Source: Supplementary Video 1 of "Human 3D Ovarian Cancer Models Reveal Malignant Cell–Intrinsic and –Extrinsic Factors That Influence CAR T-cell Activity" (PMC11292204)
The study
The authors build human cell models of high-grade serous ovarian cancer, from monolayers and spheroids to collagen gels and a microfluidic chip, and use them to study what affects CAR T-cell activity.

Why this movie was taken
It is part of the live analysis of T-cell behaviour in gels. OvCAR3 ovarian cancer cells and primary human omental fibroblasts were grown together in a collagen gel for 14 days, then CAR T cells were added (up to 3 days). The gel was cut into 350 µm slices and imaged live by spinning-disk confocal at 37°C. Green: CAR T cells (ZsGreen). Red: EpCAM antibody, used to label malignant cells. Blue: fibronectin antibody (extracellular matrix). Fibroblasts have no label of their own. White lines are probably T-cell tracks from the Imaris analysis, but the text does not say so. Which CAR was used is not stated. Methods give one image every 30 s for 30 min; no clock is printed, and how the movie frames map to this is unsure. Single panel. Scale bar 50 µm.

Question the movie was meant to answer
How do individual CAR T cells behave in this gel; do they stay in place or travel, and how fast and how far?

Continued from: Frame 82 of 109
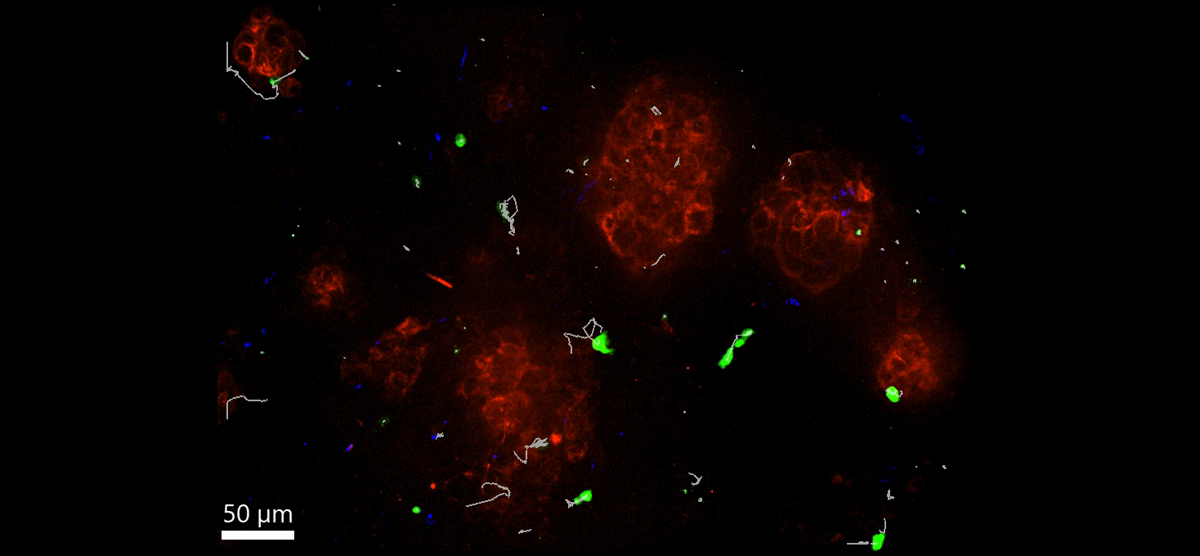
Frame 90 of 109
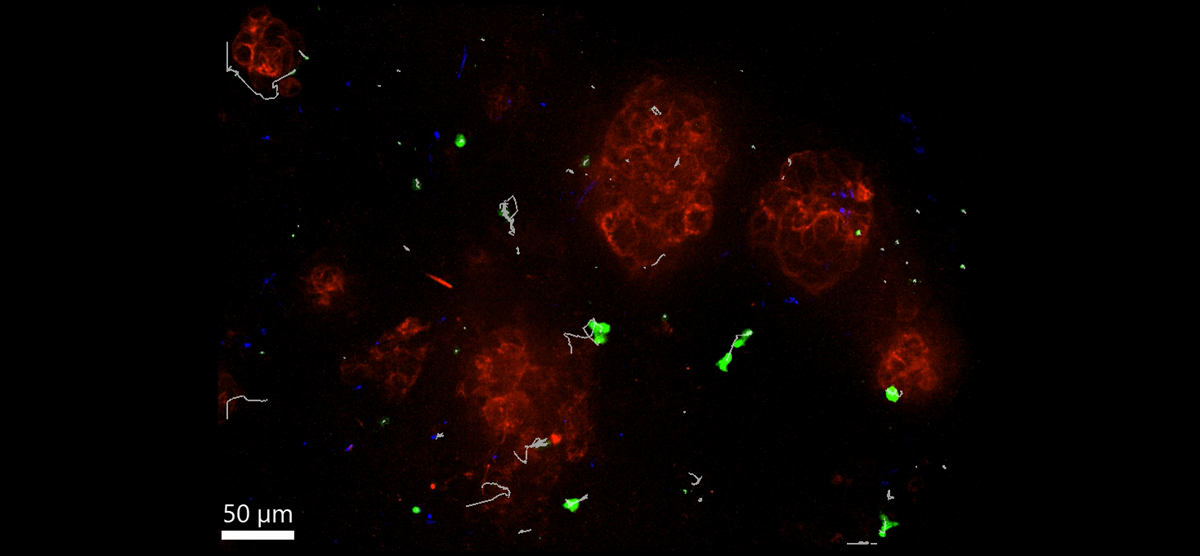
The T cell at the upper-left notch probably passes through the cleft. Its body lingers briefly at the head of the notch, is lost from view for about a minute at 30 s per image, and then a faint ZsGreen patch appears about 12 µm away on the far side of the EpCAM-positive lobe, where the same track line leads. A cell squeezed thin or lying deeper behind the lobe would vanish like this. It may have gone between the two tumour masses or under them, so invasion of the nest itself remains unproven.

The T cell by the lower nest reverses once more. Its fan collapses into an upright block, then becomes multi-lobed while the body moves about 9 µm back along its looped track. The bottom-edge T cell resumes crawling: it stretches, gathers, stretches again and branches into several points, covering roughly 12 µm (about 6 µm/min). The branching probably means new fronts are testing different collagen gaps. The T cell below the lower nest compacts gradually over about 9 µm of its path.

A faint T cell emerges at the flank of the largest nest, probably from another depth. The ribbon's lower mass shifts about 4 µm away, leaving almost no visible bridge; the track line hides whether they have separated. The T cell on the small nest keeps contact, and the nests remain intact.

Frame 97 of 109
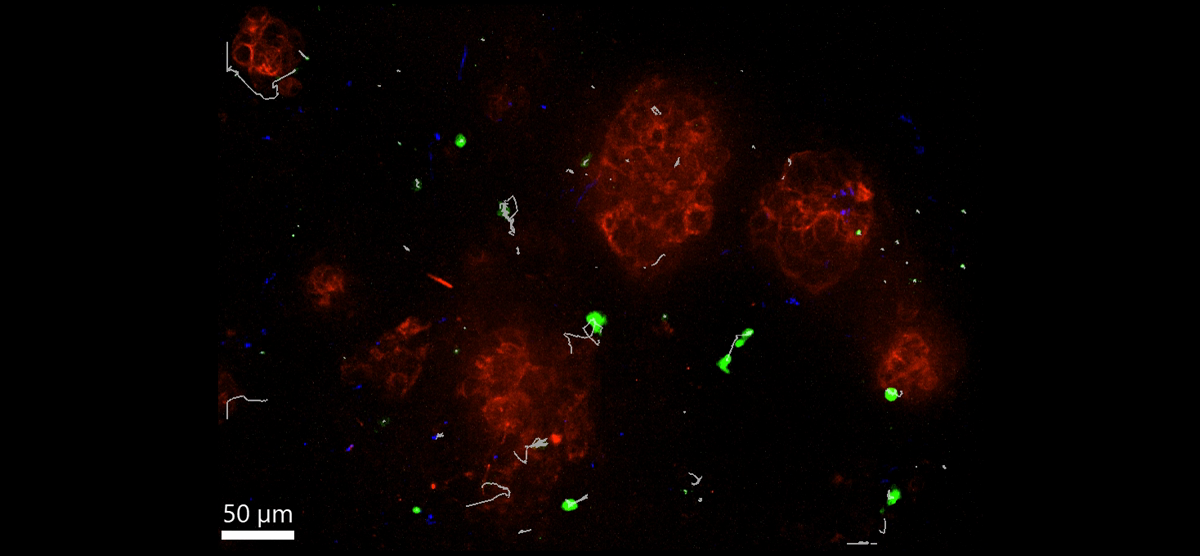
The bottom-edge T cell makes one of the movie's clearest directed advances, completing a full crawling cycle. Its branched body resolves into a long, thin column, dims and forks into two leading prongs with a thin tail, then gathers into a bright, compact body about 20 µm farther into the gel. At 30 s per image that is roughly 14 µm/min. One prong probably won, stretched the cell through a collagen gap, and the rear then contracted. The dimming fits a thinned body or a brief depth change. A faint ZsGreen trace behind it may be a trailing tail or shed fragment.

Beyond the upper-left cleft, the faint T-cell patch brightens and reaches farther along the nest's far flank, then dims again. It keeps to the margin after the cleft, so passage around or beneath the small lobe seems likelier than lasting entry into the nest.

The T cell by the lower nest also gathers its lobes: one extends along its looped track, and the body follows about 7 µm, rounding up with a short tail. It circles beside the tumour cells without engaging them. The T cell below that nest stays compact and barely moves, and the ribbon hardly changes. The T cell on the small nest rounds up in contact, and the nests show no breakdown.

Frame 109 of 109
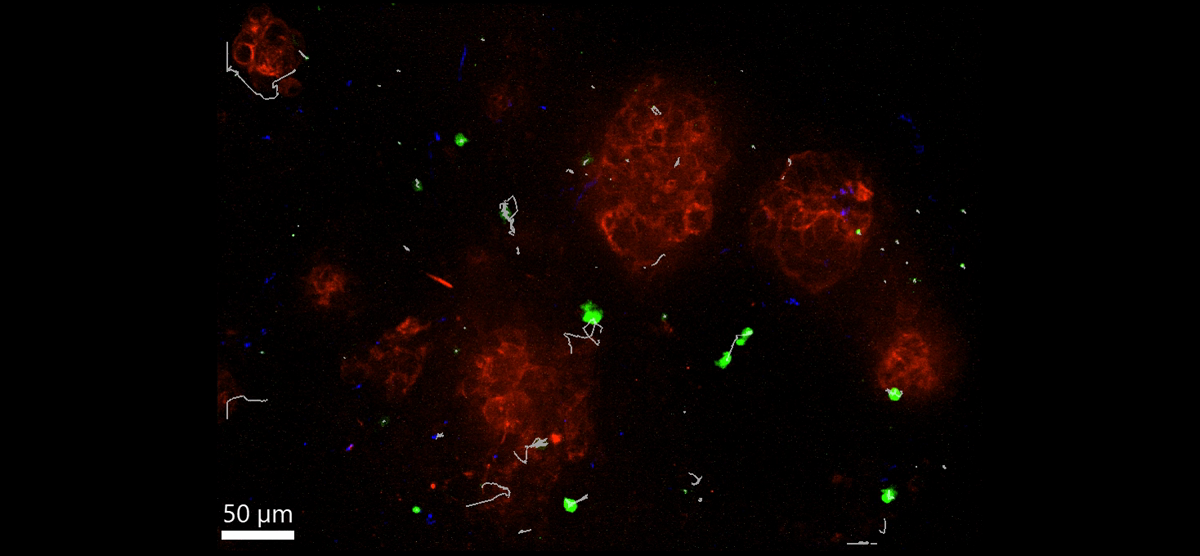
The movie ends with CAR T cells still polarising locally rather than pushing into tumour nests. The T cell by the lower nest spreads a broad, ragged fringe from its side facing away from that nest; its body follows about 7 µm, then nearly stalls with the fringe still out. The fringe is probably a ruffling front or blebs probing several collagen gaps. On the upper-left nest's far flank, a faint T-cell patch shows briefly about 12 µm farther round and is gone at the end, probably the cell from the cleft still following the margin and changing depth.

The bottom-edge T cell stretches, branches and re-compacts with almost no net travel, so its 20 µm advance was a burst. The trace behind it is gone, favouring a retracted tail over a shed fragment. The ribbon's two parts stay about 4 µm apart, with at most a fine strand hidden under the track line, which favours separate cells.

The T cell on the small nest shifts only 2–3 µm, keeping contact to the end: confinement compatible with antigen-induced arrest, though unproven. Nests stay intact, but this window may be too short to reveal killing.

Overall, motile cells search in bursts and reversals while others stay put. The 109 frames hold about 55 distinct images, so at 30 s each the movie covers about 27 min.

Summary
CAR T cells crawl through collagen by pushing out a front, squeezing forward and gathering up the rear, while the EpCAM-labelled OvCAR3 nests stay anchored. Motile cells worked in bursts, pauses and reversals. The left-edge cell travelled about 24 µm by frame 26, reached the flank of a nest cut by the field boundary, turned along it and had left view by frame 55. One cell followed the upper-left nest's margin from about frame 12 to 84, was lost in the border notch, and probably reappeared beyond the cleft near frame 90, on the far side of a small lobe. The cell by the lower nest kept turning and ended only about 33 µm from its start. A faint cell shuttled over EpCAM-positive cells in that nest's outskirts. The bottom-edge cell moved little until frame 82, then advanced about 32 µm by frame 109. The cell on the small nest kept contact and ended about 5 µm from its start. No nest broke down, and entry between tumour cells was never proven.

The 109 frames hold about 55 distinct images, most shown twice, so cells seem to jump together. At the stated 30 s per image the movie covers about 27 min, with frames 26, 55 and 82 near 6.5, 13.5 and 20 min.

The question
The movie answers partly. Individual CAR T cells behave differently: some stay, some wander and a few travel. Frames 1 and 109 show stationary cells, including the one on the small nest. The cell below the lower nest keeps moving yet ends about 3 µm from its start. Travel is clearest in frames 1–26 (left-edge cell), 12–84 (margin-following cell) and 82–109 (bottom-edge cell), with net distances of about 24–46 µm. A very faint cell below the lower nest also ran about 30 µm out by frame 26, then turned back.

At 30 s per image, motile cells averaged about 4–7 µm/min, with single steps up to about 18 µm/min; the stillest cells stayed under 1 µm/min. In human ovarian tumour slices, T cells in the stroma had a median speed of about 4 µm/min [PMC4600956]. Few cells, exits and depth changes limit both speed and distance estimates.

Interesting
1. A round CAR T cell between the upper-left and largest nests stays still without visible tumour contact, stiller even than the cell on the small nest. Immobility therefore need not mean antigen arrest; it could reflect exhaustion, death or trapping. I am confident it stays still, not why. Calcium and viability reporters, antigen-negative tumour cells and non-CAR T cells would separate these.

2. One T cell curves around a nest, enters a cleft and probably comes out beyond it, instead of staying among the tumour cells. Aligned matrix, unlabelled fibroblasts or weak tumour adhesion could guide it; in some human ovarian tumours, collagen rings steer T cells parallel to the border [PMC4600956]. The path to the cleft is clear, but it is one cell and its exit is faint. Collagen reflectance, labelled fibroblasts and integrin blockade would test guidance; 3D views would resolve whether it passed between tumour cells.

3. The bright cluster becomes two masses about 23 µm apart, the upper staying nearly in place, with a clear gap from about frame 90. One T cell may be leaving a partner, a division may be finishing, or one cell may still be joined by a fine strand. I favour two cells, with moderate confidence. Nuclear and membrane labels would decide.

